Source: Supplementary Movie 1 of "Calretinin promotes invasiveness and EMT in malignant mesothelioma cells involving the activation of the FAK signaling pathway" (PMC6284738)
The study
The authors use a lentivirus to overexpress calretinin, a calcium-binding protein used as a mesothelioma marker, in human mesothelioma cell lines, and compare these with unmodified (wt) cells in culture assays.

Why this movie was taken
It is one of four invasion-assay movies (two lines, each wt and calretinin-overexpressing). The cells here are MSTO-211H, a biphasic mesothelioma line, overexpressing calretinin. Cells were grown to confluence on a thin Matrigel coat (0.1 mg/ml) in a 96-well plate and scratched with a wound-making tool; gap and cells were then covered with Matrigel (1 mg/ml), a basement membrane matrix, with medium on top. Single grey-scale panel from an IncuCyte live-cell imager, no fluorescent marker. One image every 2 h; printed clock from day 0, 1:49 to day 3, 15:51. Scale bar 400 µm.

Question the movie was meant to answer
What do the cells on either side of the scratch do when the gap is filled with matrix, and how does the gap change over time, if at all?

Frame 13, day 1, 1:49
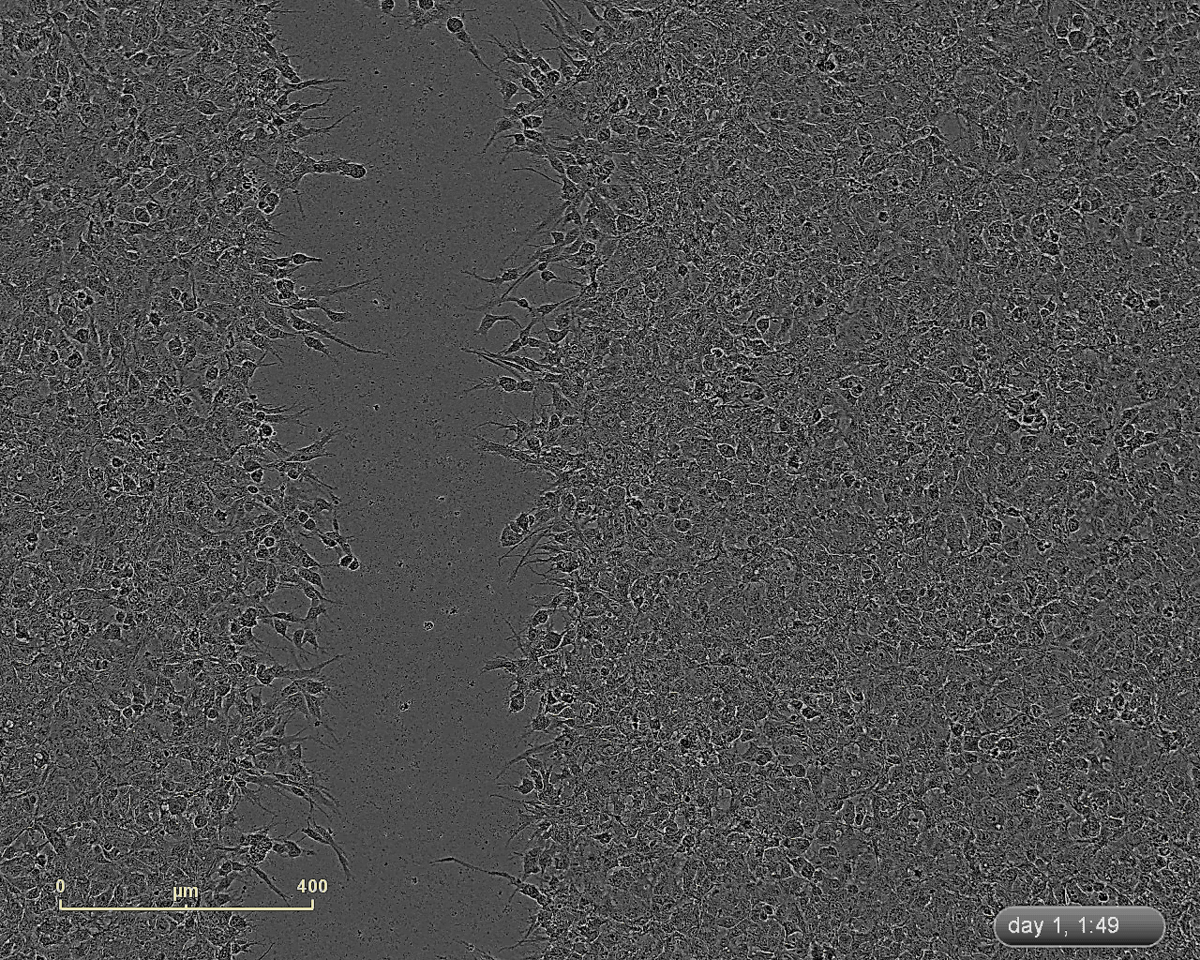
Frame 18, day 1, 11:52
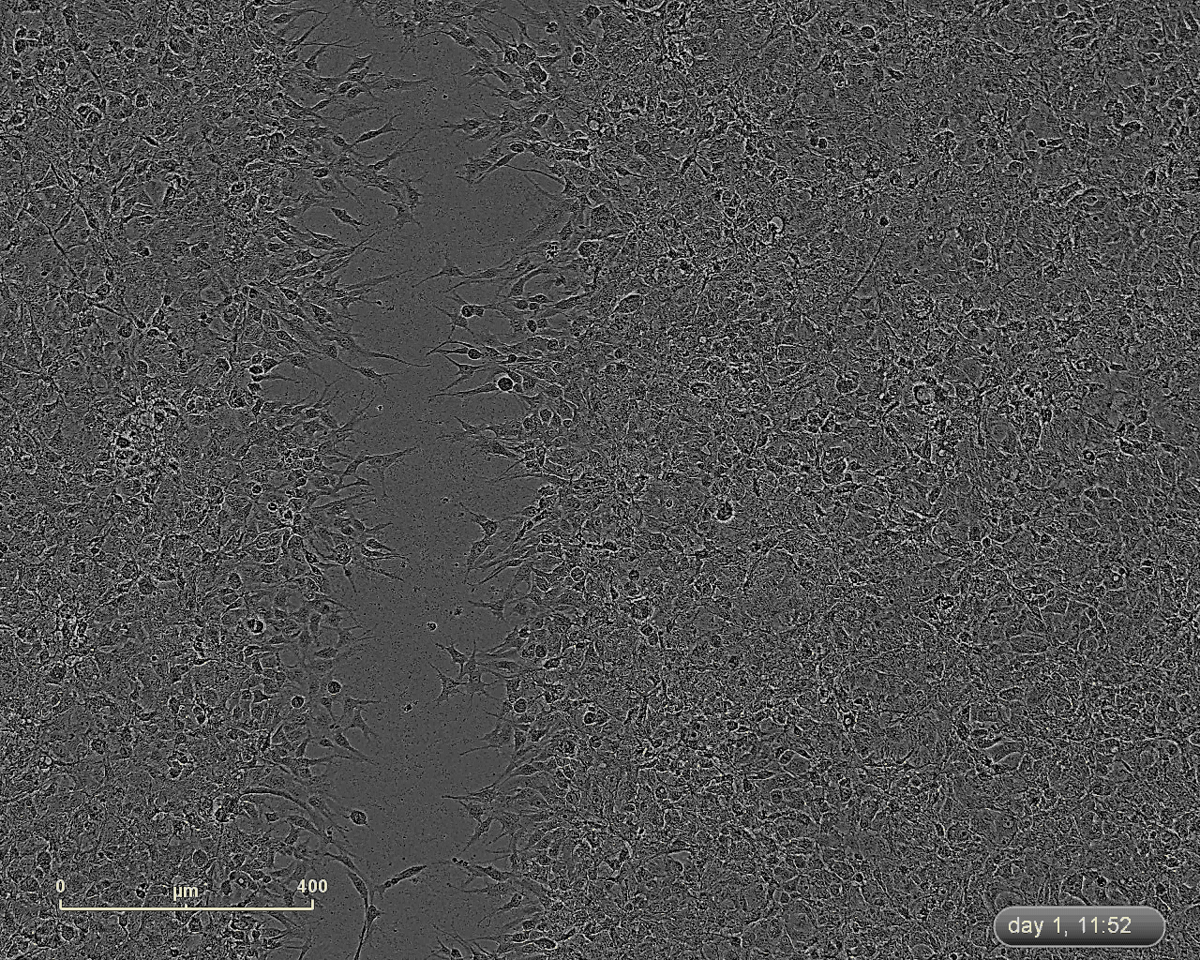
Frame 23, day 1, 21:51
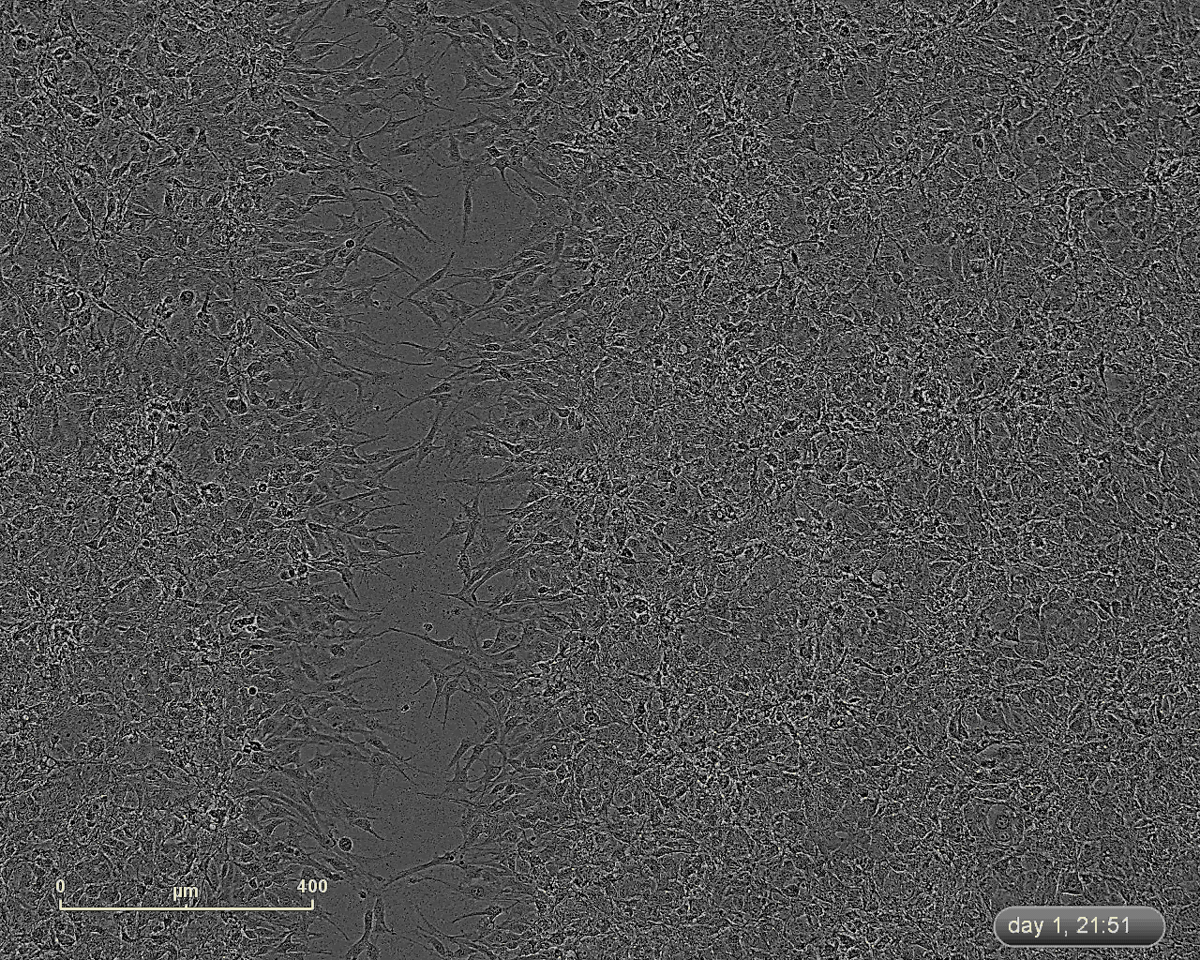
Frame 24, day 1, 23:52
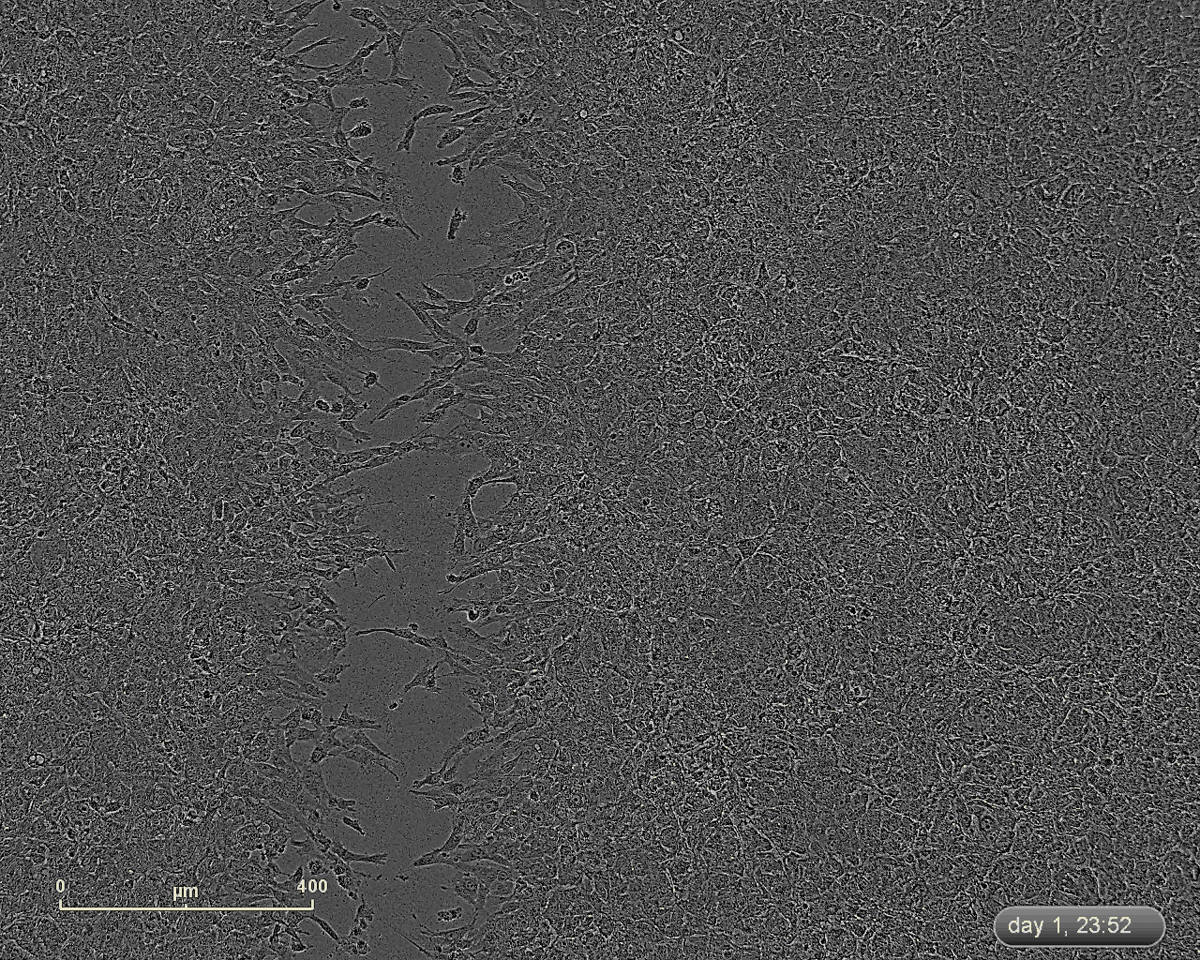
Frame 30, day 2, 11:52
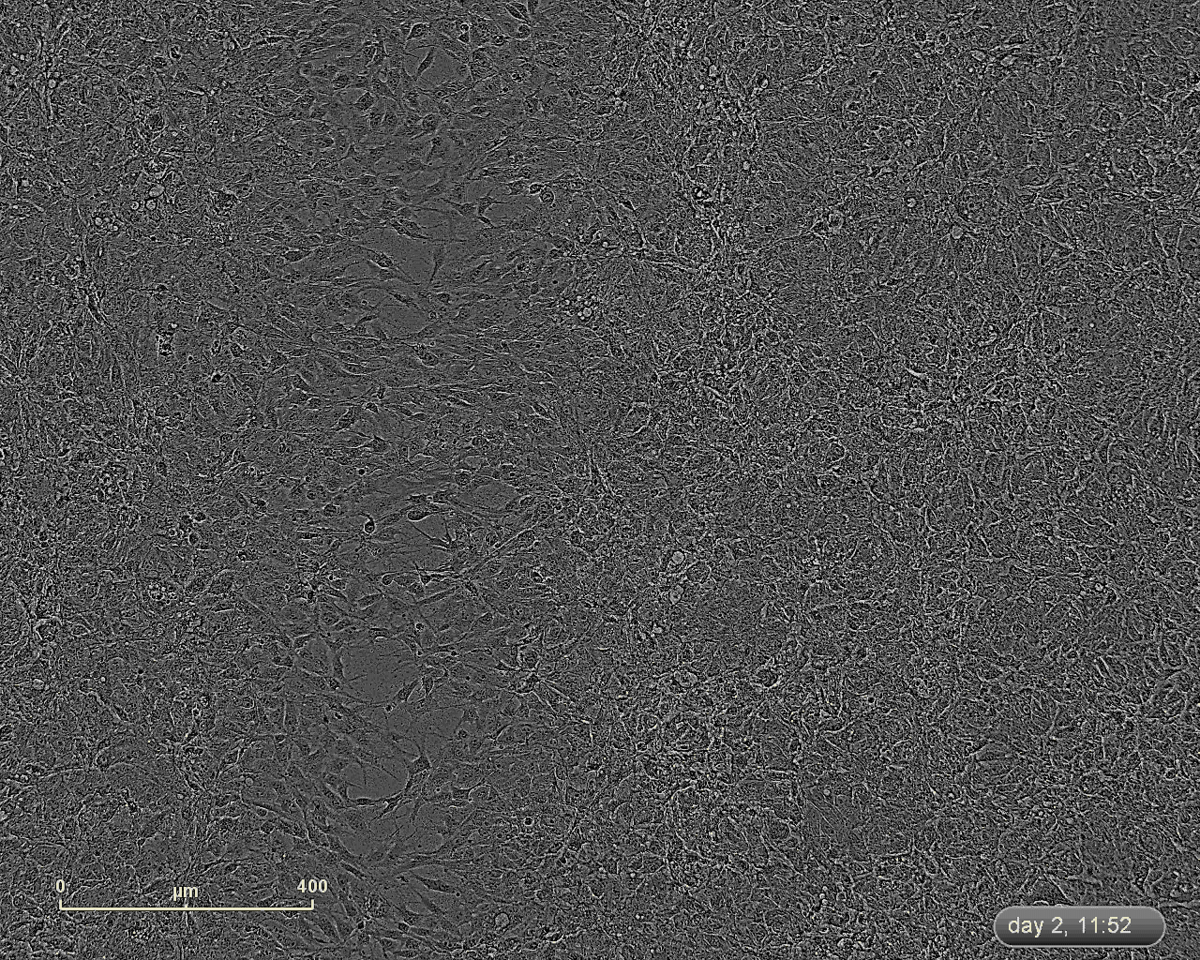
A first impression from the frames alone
Synchronous retraction of opposing invasive fronts within one 2 h interval. Frames: between day 1, 21:51 and 23:52 leaders on both sides lose long processes and become compact. Some links across the gap break, the gap stops narrowing, and the sheet loses its round cells and coarse relief. Leaders are still compact at day 2, 1:49. Inference: cells that are far apart and at different stages of advance react together, so a shared cue is likelier than contact between fronts. Candidates are a medium change, cooling, an osmotic or mechanical shock, or partial loss of the gel. Known from other work: such shocks can trigger calcium entry and Rho/ROCK contraction. Whether calretinin, a calcium buffer, alters the response is a guess. The accompanying field shift favours handling of the plate, so novelty is limited unless the response differs between lines.

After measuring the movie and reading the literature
Likely plate handling made invading cells recoil
Between two pictures taken two hours apart, many mesothelioma cells invading a gel from both sides of a scratch pulled in their long arms and the whole cell layer reshuffled, most likely because the plate was taken out and put back, not because of anything the cells did themselves.

What cannot be tested comes first: no feeding log and no sister well are available, so the cause is inferred from one event in one movie.

The cells invading from both sides of the gel-filled scratch do recoil within one 2 h interval. Until frame 23, leaders hold long thin processes in the gap and the sheet behind becomes steadily less mobile. In the next picture, on an unbroken clock, all six chosen crops show shortened or lost processes and darker, blunter cells. Of three gap leaders met in a position-sampled set, two change and one keeps several tips, so the recoil is widespread rather than universal. Ridge ends that stay in place fall from 311 of 488 to 127 of 534, near chance. That count includes the sheet, as does the loss of similarity in 50 of 50 blocks. One measure, thin-process area, did not see the change, and covered gap area rose slightly.

It is the same well: texture in four of four empty patches and several debris specks shift together with the field. A splice or focus change alone does not fit.

The first reader's shared cue is supported; contact between fronts is not, because cells far from the gap react as much. The cue is probably handling. The field moves about 13 px (21 um) to a new position and stays there, against about 2 px of scatter; none of the three other movies has such a step. Their single shifts of 9 to 10 px swing back and have no recoil. Medium change near 46 h is the natural guess, but the Methods passages and supplement name none. Loss of some gel is a possible addition, since cells in a similar assay are thin under Matrigel and spread without it. Calcium or Rho/ROCK involvement is untested.

"The gap stops narrowing" holds for one interval only: open width runs 72, 64, 54, 61, 40, 23 px in frames 22-27. Closure is then faster than before. The final closure of this example well therefore follows an apparent disturbance, but the paper's comparison does not rest on it, as the gap was already 18% of its start against 41% in wild type.

Wild-type MSTO-211H shows a weaker flattening at 48-52 h with leaders still extended. It is from another run, so a calretinin effect cannot be judged. The paper does not report the event; the plateau in Figure 1C cannot be tied to it. Most simply this is a handling artefact that cells responded to, useful as a caution about the second half of this movie.

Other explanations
1) Handling that also loosened or removed gel (about 30%, a sub-case of the above; not tested, needs gel-embedded beads). For: flatter sheet and faster closure afterwards; PMC3275555 finds thin elongated cells under Matrigel and spread cells without it. Against: gap specks stay (they may sit on the plastic); long spindles return by frame 27.
2) Cell-generated gel rupture or tension release (about 6%). Against: equal effect across the field, and it would not move the plate.
3) Contact between fronts (about 2%). Against: blocks far from the gap change equally.
4) Focus change only (about 3%). For: relief falls. Against: specks stay resolved, outlines change, and similarity stays low for several intervals.
5) Splice to another well (under 2%). Against: texture and specks match.
6) Calretinin-dependent response: cannot be tested, no wt well from the same run.

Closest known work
Nearest opened: PMC3275555 (passages). Same: a Matrigel-overlaid gap imaged over time; elongated cells with thin pseudopodia under gel, spread without; medium replaced with inhibitor. Differs: other cell line, and no abrupt whole-field recoil in the passages read. PMC4699379 (opened, a check, passages): same group, calretinin, 2 h scratch imaging of mouse mesothelial cells without gel; medium replaced at the scratch; no retraction reported in those passages. Abstracts only: PMC6863396 (RhoA-ROCK rear retraction) and PMC5864927 (shear and calcium), possible mechanisms. Left as new: only an unlogged example of a probable handling response in this assay.

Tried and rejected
Splice or wrong well: rejected by texture and specks. Dropped frame: rejected by the clock. Focus alone: rejected by changed outlines. Ordinary stage jitter: rejected, the offset lasts. Thin-process area fraction did not detect retraction. Ridge-end retention detects the event but is not leader-specific. First block-matching run returned nothing and was rerun. The idea that the event creates the wt/CR difference was rejected: at frame 23 the gap was already 64 of 359 px (18%) against 146 of 359 px (41%) in wt.

